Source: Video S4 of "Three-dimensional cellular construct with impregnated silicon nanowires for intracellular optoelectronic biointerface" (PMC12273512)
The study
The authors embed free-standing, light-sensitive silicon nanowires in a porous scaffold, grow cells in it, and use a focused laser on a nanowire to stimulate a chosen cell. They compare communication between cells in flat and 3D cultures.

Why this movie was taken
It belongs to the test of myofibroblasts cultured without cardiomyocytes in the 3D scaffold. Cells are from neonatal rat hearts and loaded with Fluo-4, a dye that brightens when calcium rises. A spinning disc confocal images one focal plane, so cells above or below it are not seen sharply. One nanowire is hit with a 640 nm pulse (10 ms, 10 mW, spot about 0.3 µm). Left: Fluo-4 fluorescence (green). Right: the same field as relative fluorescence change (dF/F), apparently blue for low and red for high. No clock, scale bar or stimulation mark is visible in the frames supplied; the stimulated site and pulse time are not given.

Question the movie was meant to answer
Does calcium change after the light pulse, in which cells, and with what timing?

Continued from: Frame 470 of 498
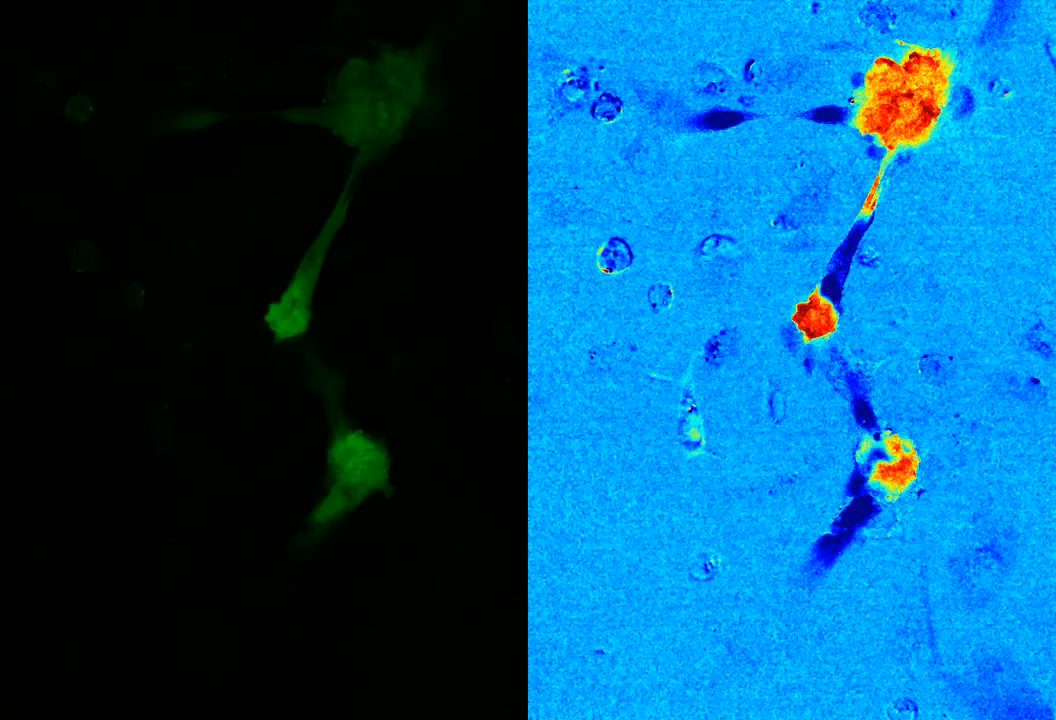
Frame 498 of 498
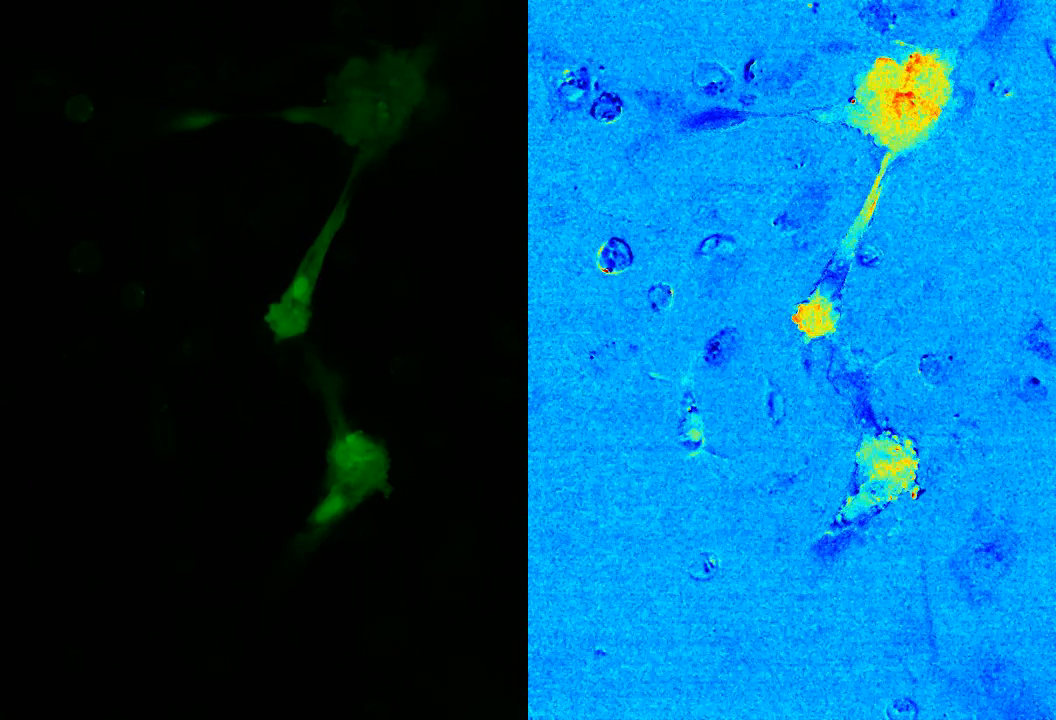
The clusters' calcium rise reaches the follower cells, then eases, and weaker beats follow. By frame 475 the long spindle body is strongly raised, and the distant cell and most of the pair's cytoplasm are above baseline, while the lowest cluster's tail responds mostly near its base. The small cluster clears furthest, falling below baseline by 484 while the spindle body stays high. The upper cluster beats again near 487 and 492 and is rising once more at 498; the small cluster comes up with it from about 492.

The spindle cells keep declining through these beats, and the distant cell falls back toward its quiet level. They may be refractory, have partly emptied stores, or receive a signal below threshold. Their raw signal is still well above quiet levels, so below baseline in the map does not mean silent; slow bleaching adds to this.

The bright spot in the long spindle cell lies below its own baseline at 498 although it is still brighter than its surroundings, so raw contrast alone cannot prove late draining.

The movie ends mid-activity, showing repeated network-wide rises, probably through coupling. The isolated cell remains only slightly raised, long after its single step.

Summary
Cells in three clusters and the myofibroblasts joined to them alternate between active phases, in which calcium rises repeatedly, and quiet phases. The movie opens active and clears by about frame 30. Active phases then begin near frames 62, 169, 277-279, 363 and 468, at spacings of about 108, 108, 85 and 105 frames. Within each, the clusters beat several times, mostly 7-11 frames apart, with the upper and lowest clusters in step. The long spindle cell, the pair beside the upper cluster, the bridging cell, the lowest cluster's tail and the distant cell reach half of their rise about one to three images later and show the beats only as a smoothed, raised level or not at all.

Release from the endoplasmic reticulum or entry across the membrane probably raises calcium, and pumps clear it; neither was tested. Synchrony suggests gap junctions or another common trigger, but without a frame interval the lags cannot be converted to seconds. In other cultures, a fibroblast placed between two cardiomyocytes passes the beat with a delay of milliseconds (PMC3123623). The map's baseline matches the average of the first 82 frames, active and quiet together, and its floor hides early rises and late clearance, so raw Fluo-4 is the better guide.

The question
Probably yes, in one isolated cell. At frame 167 a small cell outside the network raises its calcium in a single image, first around a bright speck, probably a nanowire. The signal fills the far end by about frame 180 and fades slowly over the rest of the movie. In another recording from this study, a cell likewise brightened at one spot, filled along its length and stayed raised. At 167, and again at 334, faint bodies all brighten briefly as they did at the start of imaging, which fits short pauses when light could have been given. The pulse itself is not marked, so this remains an inference. At 334 the isolated cell gains no more than the other bodies.

The network starts its rise within one or two images of the step at 167. A link is possible, but that rise falls evenly between the previous and next onsets, the other active phases begin without a step in the isolated cell, and nothing follows 334 for more than 20 frames. Spontaneous firing explains the network most simply. Pulse times, repeats and laser controls without a nanowire are needed.

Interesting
1. The clusters beat in trains while the cells joined to them smooth the rhythm. Clusters may hold contaminating cardiomyocytes: cultured rat cardiomyocytes show spontaneous calcium oscillations, and bursts of them when L-type channels are activated (PMC5244425). The rhythm is clear; cell identity is a guess. Stain for troponin, α-smooth muscle actin and connexin 43, and record membrane voltage.

2. The isolated cell's calcium starts at a point and lasts for hundreds of frames, yet it ignores the network's beats. The point start is clear; a nanowire cause is probable, and lasting entry or membrane damage could explain the duration. Mark the pulse, image the nanowire by reflection, remove external calcium, and check membrane integrity with an impermeant dye.

3. Oval regions stay low while surrounding cytoplasm rises (172, 279, 365, 470), probably nuclei filling late. In the pair beside the upper cluster they also fall a few frames after the cytoplasm. I am fairly confident about filling, less so about draining, which is weak in the long spindle cell. Test with a nuclear stain and ratiometric sensors targeted to nucleus and cytosol.

